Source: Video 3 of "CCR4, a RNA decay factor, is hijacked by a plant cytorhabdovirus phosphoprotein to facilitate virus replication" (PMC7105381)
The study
The authors study how the phosphoprotein (P) of a plant cytorhabdovirus, Barley yellow striate mosaic virus, relates to the barley mRNA deadenylase CCR4 (HvCCR4). Proteins are expressed in Nicotiana benthamiana leaves by agroinfiltration and the living epidermal cells are filmed by confocal microscopy.

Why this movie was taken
It is the drug-treated half of a pair; the other movie is the DMSO control. P and HvCCR4 carry the two halves of YFP (YN-P and YC-HvCCR4), so YFP signal (shown green, yellowish over red) appears where the two proteins associate (BiFC). Red is mCherry-HDEL, a marker of the endoplasmic reticulum. According to the caption, leaves were treated with 10 µM latrunculin B (LatB), which disrupts actin assembly; the text says at 2 days post infiltration, with imaging 3 h later. The label in the frames names the proteins but not the drug. Single panel. The printed clock runs from 20:29:27 to 20:30:45, about 78 s. Scale bar 2 µm.

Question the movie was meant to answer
How do the YFP signal and the ER marker behave over time in LatB-treated cells?

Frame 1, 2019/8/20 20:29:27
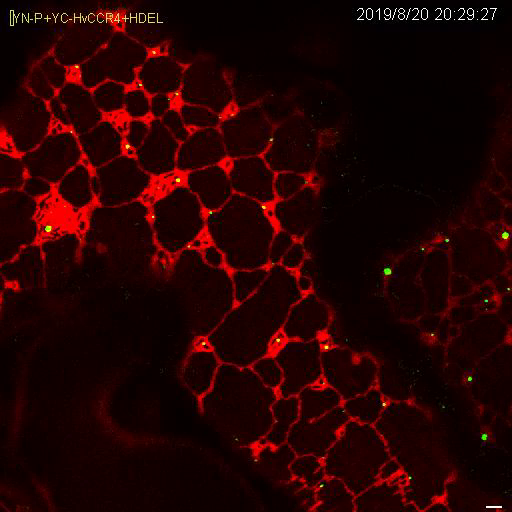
In this leaf epidermal cell, the endoplasmic reticulum (ER) lies as a thin sheet of network in the cortical cytoplasm, between the plasma membrane and the large vacuole. The mCherry-HDEL marker fills its lumen, showing tubules joined into polygons several micrometres wide and broader, sheet-like patches with small gaps at some junctions. In plant cells generally, myosins moving along actin drive most ER remodelling and cytoplasmic streaming, and carry many organelles and granules.

HvCCR4 shortens mRNA poly(A) tails, and deadenylases of this type are often linked to P-bodies. YFP forms only where viral P and HvCCR4 come close enough to join its halves, and because that union is largely irreversible, a spot may mark where complexes have travelled as well as where they formed. LatB binds actin monomers and blocks filament assembly, so this movie tests whether the complexes and the ER still move without it.

At the start, the P–HvCCR4 complexes are concentrated in discrete granules, the brighter ones about 0.35–0.9 µm across. Many sit on or against ER tubules, junctions and sheets, while few lie in the open meshes. Most granules in this cell are about 0.5 µm or less, but one of about 0.8 µm sits on the broadest ER sheet. Several others of 0.5–0.9 µm lie in the neighbouring region, where the ER is faint, probably partly out of focus. The network is intact, but one frame cannot show whether it is moving or whether LatB shaped it.

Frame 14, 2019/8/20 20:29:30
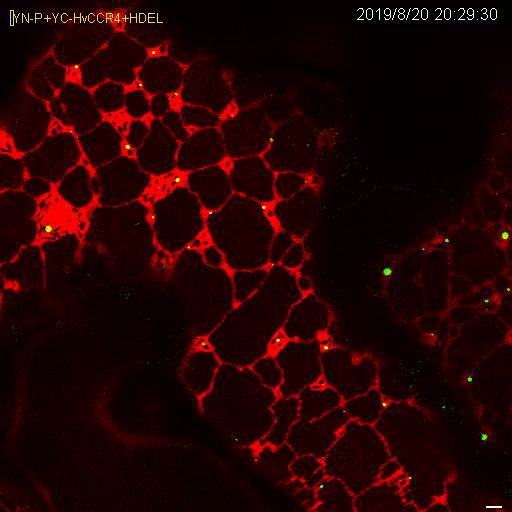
The P–HvCCR4 granules are essentially held in place. Over these 3 s the brighter ones, both on the ER and in the neighbouring region, shift by far less than a micrometre and keep the same tubule, junction or sheet beside them. In untreated leaf epidermal cells, myosin-driven organelles often travel at a micrometre per second or more, so a granule being carried would have gone several micrometres. The stillness fits loss of actin tracks, although granules can pause in untreated cells too, and only the DMSO movie can tie it to LatB.

The ER also keeps its polygons and main junctions, so large-scale flow is absent. Its sheets are not completely rigid: small gaps in the patch beside one granule look sharper and slightly rearranged. That could be local membrane fluctuation, which does not need actin transport, but a small focus change would look similar. The faintest spots that come or go may likewise be crossing the thin focal plane.

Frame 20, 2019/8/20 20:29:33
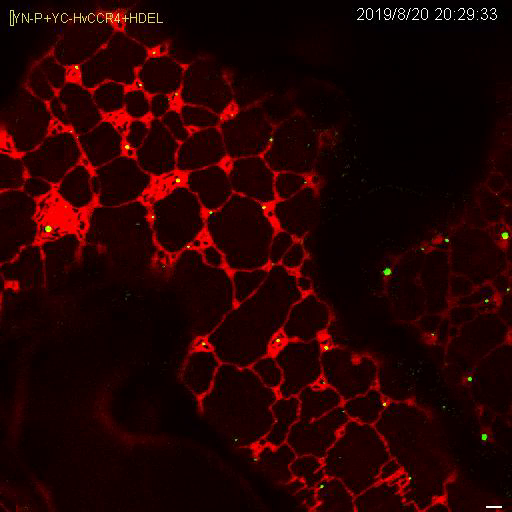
The P–HvCCR4 granules remain confined, now for about 6 s from the start, which makes a momentary pause between transport runs a less likely explanation for so many at once. The brighter granules on ER sheets and junctions, and the larger ones in the neighbouring region, shift by about a tenth of a micrometre at most. That is no more than local jiggling. Motors are evidently not carrying them, and crowded cytoplasm or attachment to the ER probably limits diffusion too, though staying together does not prove a tether.

The ER polygons also persist, while the sheet continues to change finely: a small gap now shows against one bright granule, and others in that patch have altered shape. The surrounding tubules stay about equally sharp, so real membrane fluctuation seems somewhat more likely than a focus change. In other plant cells, the ER network likewise persists after actin disruption while its remodelling slows; anchoring to the plasma membrane may help hold it here.

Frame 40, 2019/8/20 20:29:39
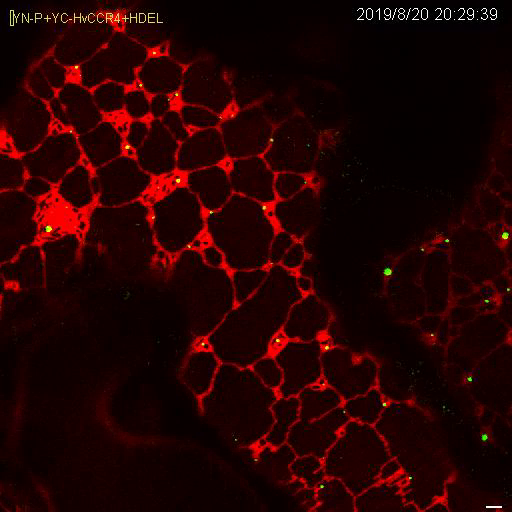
The P–HvCCR4 granules are still caged, now for about 12 s in all. The bright one on the ER sheet, the one at the junction above it and the small one on the tubule below each shift by about 0.1 µm or less. A freely diffusing particle of this size would drift several micrometres in watery fluid over that time, so lack of motor transport alone does not explain such tight confinement. Crowded cortical cytoplasm, or attachment to the ER or something beside it, probably holds them.

The ER's polygons persist too, and the larger gaps in the sheet stay in nearly the same places while their edges change. The membrane is therefore reshaping locally rather than flowing past the granules, consistent with weak actin-driven remodelling. A faint spot within the sheet, present at the start but almost lost 6 s ago, is visible again at the same place. It is therefore probably a small granule moving slightly across the focal plane, and its return is no sign of newly assembled complexes.

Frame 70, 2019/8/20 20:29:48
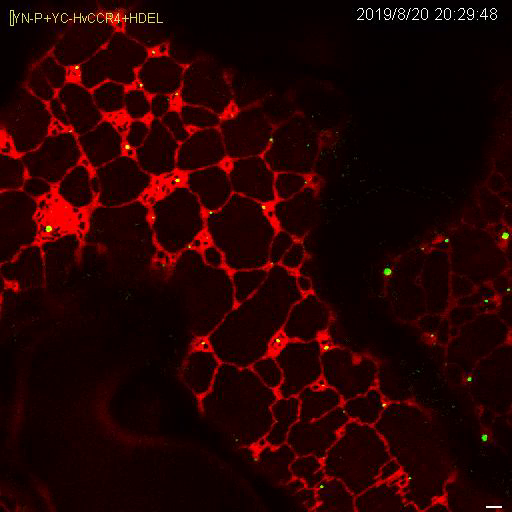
The P–HvCCR4 granules remain trapped after about 21 s, while the ER keeps its polygons but continues to reshape within its patches. The granules on the sheet and the junction above it stay within roughly 0.1 µm of their last positions, and none visibly runs along a tubule. Confinement this long, across the field, fits the absence of actin-based transport.

Near the junction granule, the small patch now looks more open, and a thin tubule beside it stands out more clearly. In the larger sheet, gap edges change while the main gaps persist. Thermal membrane fluctuation or remaining ER-shaping activity probably drives this, although small tubules may partly move in and out of focus. In other plant cells, sheet-like ER often expands after actin disruption; these patches fit that pattern, but this movie has no pre-treatment view.

The faint spot within the sheet is now weaker and drawn out, with no sign of continued growth, which favours a small granule near the focal limit over progressive assembly.

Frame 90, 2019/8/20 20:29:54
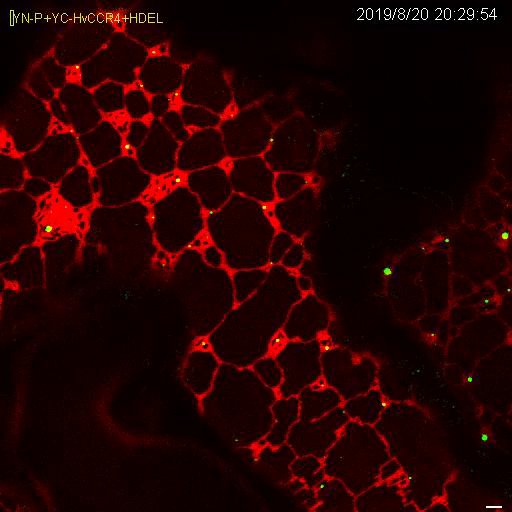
The P–HvCCR4 granules stay caged through about 27 s, while the ER around them keeps fluctuating without flowing away. The granules on the sheet, the junction and the lower tubule move by less than about 0.1 µm. The faint spot inside the sheet is compact again and in nearly the same place, so it is probably a small granule confined there near the focal limit, with no sign of steady growth.

The thin tubule beside the junction granule has faded again. It may have retracted or moved out of focus, so its earlier prominence was not lasting growth. In the sheet, one central gap has opened more clearly and another has partly filled, but the polygons persist. This local, reversible reshaping fits membrane fluctuation with little actin-driven pulling.

A faint, ragged YFP signal appeared briefly on the tubule above the sheet, then vanished. It could be a small mobile particle crossing the focal plane, but so brief a signal does not show transport along the tubule.

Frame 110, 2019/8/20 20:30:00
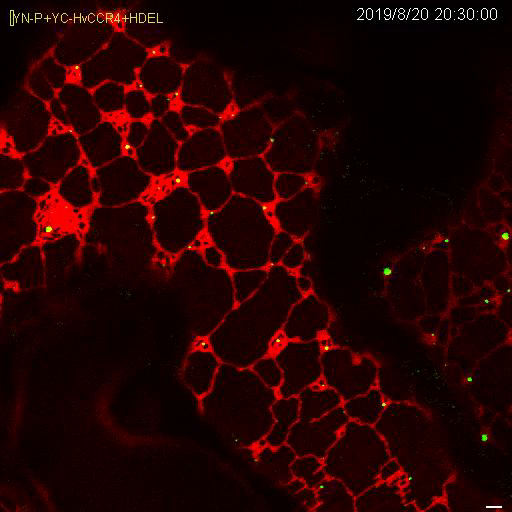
The P–HvCCR4 granules are still confined at about 33 s, so the faint one inside the ER sheet now looks like a persistent small granule rather than a passing particle. It stays compact at nearly the same site, while the brighter granules on the sheet, the junction and the lower tubule again shift by about 0.1 µm or less. The larger granules in the neighbouring region hold their places too.

The ER sheet changes shape around these nearly fixed granules: the gap beside the bright one lengthens, a central gap narrows, and the lower margin becomes more perforated. Membrane is probably shifting locally between closed sheet and short tubules, which needs no long-range pulling, and the surrounding polygons keep their layout.

A faint second YFP spot beside a granule at another ER junction is clear again at a site where it has brightened and dimmed since the start. That recurrence in place points to a small granule near the focal limit rather than one newly arrived or newly assembled, and no granule is seen travelling there.

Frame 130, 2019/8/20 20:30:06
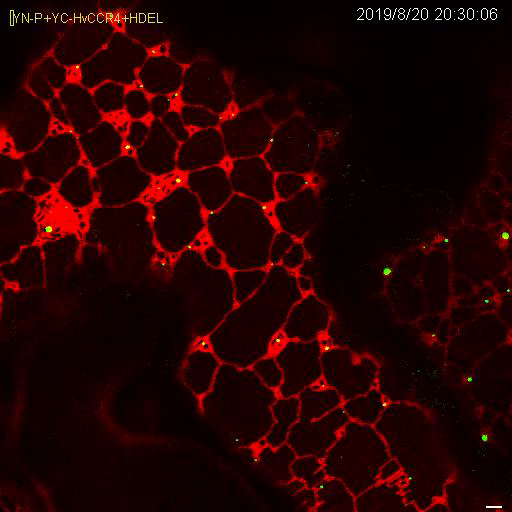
The P–HvCCR4 granules stay caged at about 39 s, and even the dim ones now behave this way. The faint second spot beside the granule at another ER junction has kept its place for these 6 s. It is therefore more likely a small confined granule near the focal limit than a particle passing through, and it shows no clear brightening to suggest assembly. The bright granules on the sheet, the junction and the lower tubule again shift by only about 0.1 µm.

ER membrane still closes and opens gaps around them. Beside the bright granule, the long gap has become rounder and the small one just above has filled, while the central gaps stay close to where they were. Such small, non-directional changes fit membrane fluctuation, though slight focus shifts may contribute. No tubule visibly extends across a mesh and the polygons hold, so actin-independent remodelling, if present, is limited to these patches.

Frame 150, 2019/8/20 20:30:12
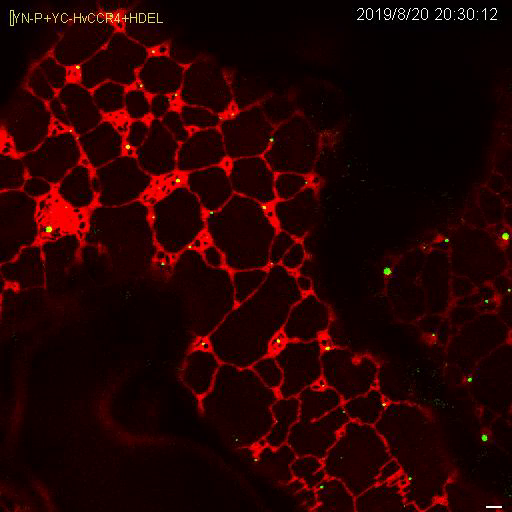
The P-HvCCR4 granules remain caged at about 45 s. Those on the ER sheet, the junction and the lower tubule are still within about 0.1 µm of their last positions, and the faint granule inside the sheet is dimmer but in the same place, as expected of one near the focal limit.

The ER membrane around them is still reversing its small changes. The gap just above the bright granule, which I described as filled, is faintly visible again at the same site. It may therefore only have narrowed below what the microscope resolves, at a few tenths of a micrometre, rather than sealed and torn open anew. The long slit along the sheet's upper margin now looks like separate small gaps, and another has become clearer beside the junction granule. The larger central gaps and the polygons persist. Such recurrence favours long-lived pores whose rims fluctuate, with small focus shifts perhaps contributing, over membrane flowing through the sheet.

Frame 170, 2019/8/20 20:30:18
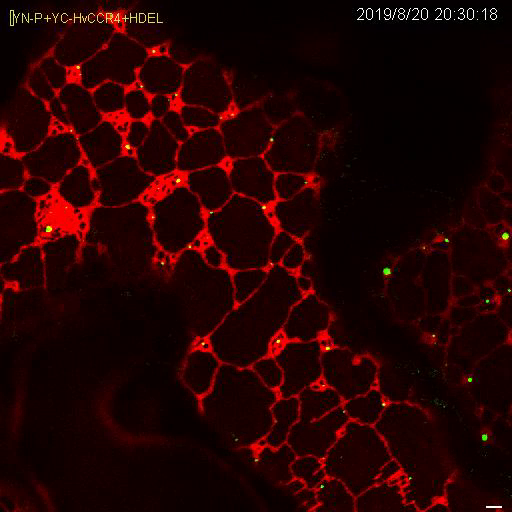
The P–HvCCR4 granules are still caged at about 51 s, while the ER sheet between them remodels mainly at its edge. The granules on the sheet, the junction and the lower tubule again move by about 0.1 µm or less. The faint one inside the sheet has become brighter and compact at almost the same site, so its earlier dimming was probably a small focus change rather than loss of complexes.

On the side facing the junction granule, the sheet's margin has drawn back by a few tenths of a micrometre, changing a blunt corner into a slanted edge. Membrane tension or lateral flow of ER membrane could do this without actin pulling, although slight tilting out of focus could look similar. Most internal gaps keep their places, supporting pores with fluctuating rims. The granule near this margin is not carried with it, and the main polygons persist, so the remodelling remains local.

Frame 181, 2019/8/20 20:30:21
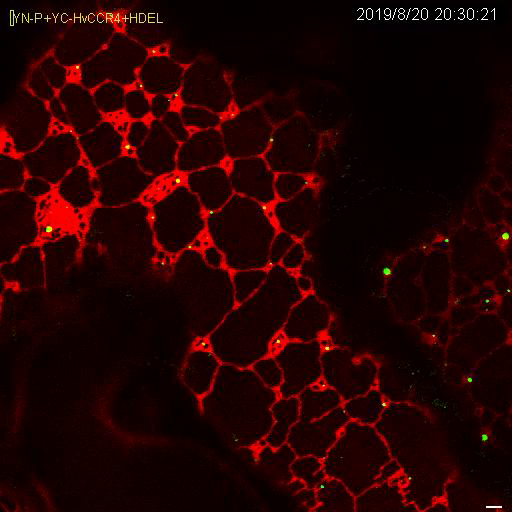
The P–HvCCR4 granules stay caged at about 54 s, while the ER membrane beside them goes on retracting at one corner. The granules on the sheet, the junction and the lower tubule again move by about 0.1 µm or less. The faint one inside the sheet has dimmed almost completely, which probably reflects slight focus shifts, since the complexes themselves are unlikely to come apart and rejoin this quickly.

The corner that drew back in the last interval has not returned: the sheet's upper margin is now a smooth arc, about 0.1 µm further in, and its slit-like gaps have narrowed. The tubule running from the junction granule's patch used to join the sheet at that corner, and it now looks thin or interrupted there. The tubule may be detaching, with membrane tension then rounding off the corner it had held out, or it may only be dipping out of focus. At the next junction along, a small gap has opened. None of this needs actin pulling, and most polygons keep their layout.

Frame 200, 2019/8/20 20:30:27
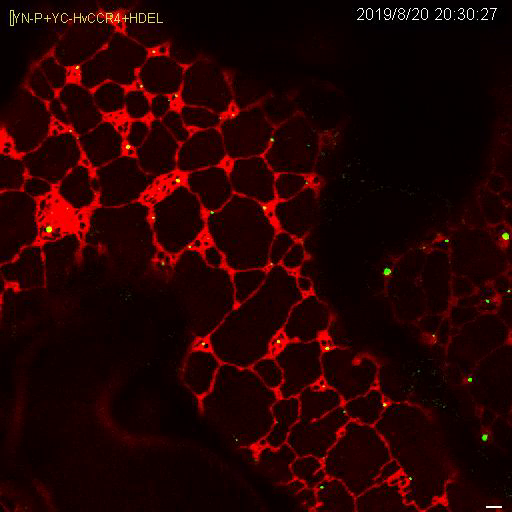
The P-HvCCR4 granules have now stayed caged for about a minute, so the drug-treated cell shows no sign of resuming granule transport. Those on the ER sheet, the junction and the lower tubule again move by about 0.1 µm or less, and the larger ones in the neighbouring region hold their places. The faint granule inside the sheet is slightly clearer again at its usual site, supporting focus shifts over loss of complexes.

The ER still fluctuates around them. A small gap appears just above the bright granule, where one has faded and returned before, while most central gaps keep their positions. This again favours persistent pores that narrow and widen. The sheet's lost corner is different, because it stays drawn back. The tubule that had joined it has dimmed further near the sheet, leaving only a faint trace across the gap, while neighbouring tubules stay about as bright. A focus shift of the whole network therefore does not explain it. Detachment, or the tubule's end alone dipping away, would. The polygons mostly persist, as expected of a network still anchored but only weakly pulled.

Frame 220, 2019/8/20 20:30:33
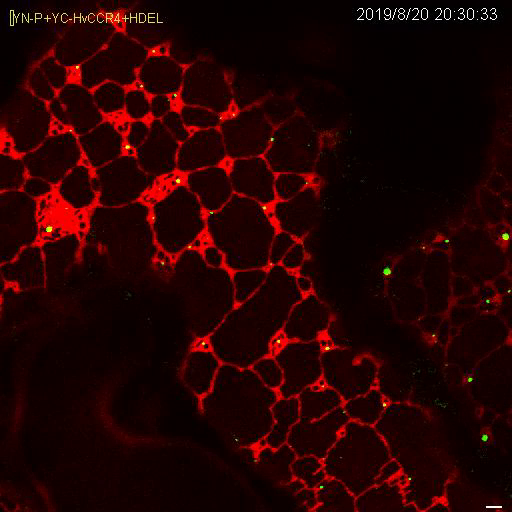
The P–HvCCR4 granules stay caged at about 66 s, even as the ER sheet beneath one of them retracts further. Those on the sheet, the junction and the lower tubule move by less than about 0.1 µm, and the bright one keeps the same gap at its side. The faint granule inside the sheet dims in place.

The sheet's upper margin has become more stepped and, on the side away from the bright granule, draws in by up to about 0.4 µm. The slit-like gaps along it have reopened at sites where they narrowed earlier. Beside the junction granule, the small gap is now more fully enclosed by a rim of ER. The pores thus keep returning to similar shapes, as thermal fluctuation could produce, whereas the margin moves mainly inward since losing its corner. Membrane tension drawing the unsupported edge back is a likely cause. The rest of the sheet and the polygons stay in place, so nothing suggests that directed pulling has resumed.

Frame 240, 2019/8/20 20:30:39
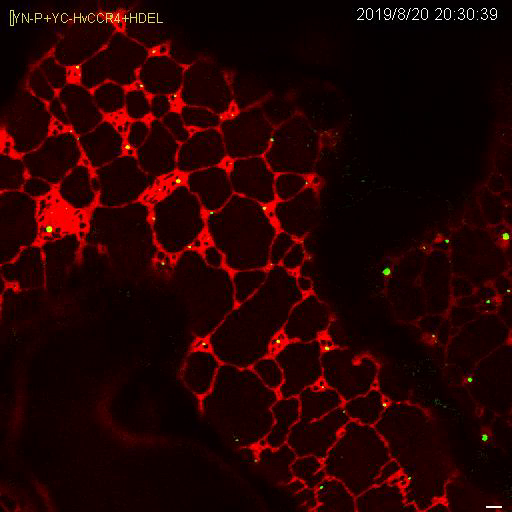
The P–HvCCR4 granules remain caged at about 72 s, with no transport run visible in the cell. Those on the ER sheet, the junction and the lower tubule again stay within about 0.1 µm of their last positions, as do the larger ones in the neighbouring region. The faint granule inside the sheet is compact and slightly clearer at its usual site.

The ER sheet's stepped upper margin is now a smoother slope, and the separate gaps along it look like a longer slit. One stretch has crept back out by about 0.1 µm, but the site of the lost corner recedes by a further 0.1 µm, so fluctuation is superimposed on a net retraction. The gap beside the bright granule has narrowed while the one above it is more distinct, yet the granule has not shifted with either. Its position therefore does not depend on the exact shape of the nearby pores, though it may still be attached to ER membrane or to something beneath it. The polygons persist.

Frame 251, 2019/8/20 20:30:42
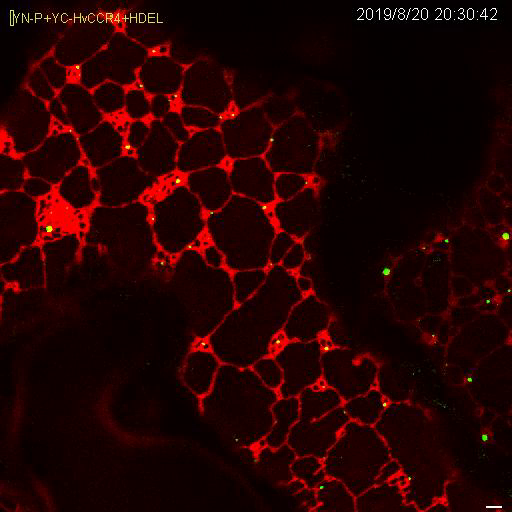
The P–HvCCR4 granules stay caged at about 75 s: those on the ER sheet, the junction and the lower tubule again shift by about 0.1 µm or less. At another junction, two small granules stand out more clearly without changing place, while the faint one inside the sheet fades almost completely. Such opposite changes within 3 s fit granules bobbing slightly across the thin focal plane, and a focus shift of the whole field would not explain them alone. They are too fast and uneven to suggest assembly.

In the sheet, the long slit along the upper margin again looks like separate small gaps. The margin is stepped once more because the edge beside the lost corner has drawn in again, by about 0.15–0.3 µm in 3 s. The central gaps and the gap above the bright granule persist, as expected if rims fluctuate around long-lived pores while the free edge retracts. The main polygons hold, with no sign of streaming or of sustained actin-driven pulling.

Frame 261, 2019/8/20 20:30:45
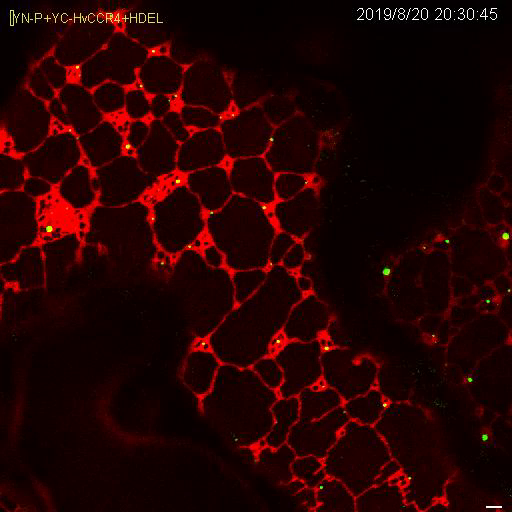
The P–HvCCR4 granules stay caged to the end, about 78 s in all. Those on the ER sheet, the junction and the lower tubule again shift by about 0.1 µm or less, and the larger ones in the neighbouring region hold their places. The faint granule inside the sheet is barely visible again at its usual site, as expected near the focal limit.

The curved tubule below the junction patch still ends as a faint tip, and its trace toward the sheet is now weaker than at any earlier time. The sheet's corner is about 1 µm back from where the tubule once joined it. Its central gaps and the one above the bright granule persist.

Over the whole movie, the ER keeps its polygons and its pores fluctuate in place, one sheet corner retracts lastingly, and granule transport stays absent. This fits loss of actin-based movement, but the DMSO control must show that LatB caused it. What holds the granules is not shown here. In a later study, granules of this P protein were tethered to ER tubules (PMC8887900), which makes ER attachment a good candidate alongside crowded cytoplasm.

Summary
In plant epidermal cells generally, myosins moving along actin carry granules and remodel the endoplasmic reticulum (ER). Here, after reported LatB treatment, viral P and HvCCR4 associate in discrete granules, many on or against ER tubules, junctions and sheets. From 20:29:27 to 20:30:45 no clearly trackable granule makes a transport run. The bright ones typically shift less than 0.05 µm between successive images 3 s apart. Over the full 78 s, the sheet granule drifts about 0.15 µm, the lower-tubule granule about 0.2 µm and the junction granule hardly at all. Faint granules dim and return in place, probably near the focal limit.

The ER keeps most of its polygons, while pores in its sheets narrow and reopen in place, probably by membrane fluctuation. One change is not reversed: a blunt sheet corner, present until 20:30:12, draws back about 0.4 µm by 20:30:18 and about 1 µm by 20:30:45.

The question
In these drug-treated cells, the P–HvCCR4 signal stays in nearly stationary granules, and the ER marker shows a persistent network with local remodelling and no streaming. The movie shows this clearly: compare 20:29:27, 20:29:48, 20:30:12 and 20:30:45, where the same granules sit beside the same ER structures. In the DMSO movie, by contrast, the network is largely rearranged within a minute, and a large granule moves up to about a micrometre in 3 s and several micrometres in a minute. The contrast supports an effect of LatB, as does a later study in which LatB reduced both ER streaming and movement of P granules (PMC8887900). Still, this is one cell area per treatment, without an actin marker or pre-treatment view. Nor does the movie show whether actin is needed for granules to form, or whether they bind the ER.

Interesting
1. The sheet corner retracts as its attached tubule fades (from 20:30:15 to the end). The tubule may have held the corner under tension, then detached. Retraction is sure. Detachment is likely but not certain: neighbouring tubules stay about as bright, yet this one's end alone could have left focus. Fast z-stacks or laser cutting of similar tubules would test this.

2. A tubule near the network's outer edge is hooked, with a swollen end, from the first frame. Until about 20:30:06 a faint trace seems to reach from its end toward a neighbouring tubule, and by 20:30:12 it has faded. It may be a free end that lost a connection, but a bend through the focal plane is possible, so confidence is low. Three-dimensional imaging with a marker of ER–plasma membrane contact sites would help.

3. Granule size varies: most in the main network are 0.5 µm or less, but one on the broadest sheet and several in the neighbouring region reach 0.7–0.9 µm. Large ones may have merged earlier or grown where more P and HvCCR4 is made. The size difference is clear, its cause a guess, and no fusion was seen. Measuring size against expression, with a P-body marker and photobleaching recovery, would test this.

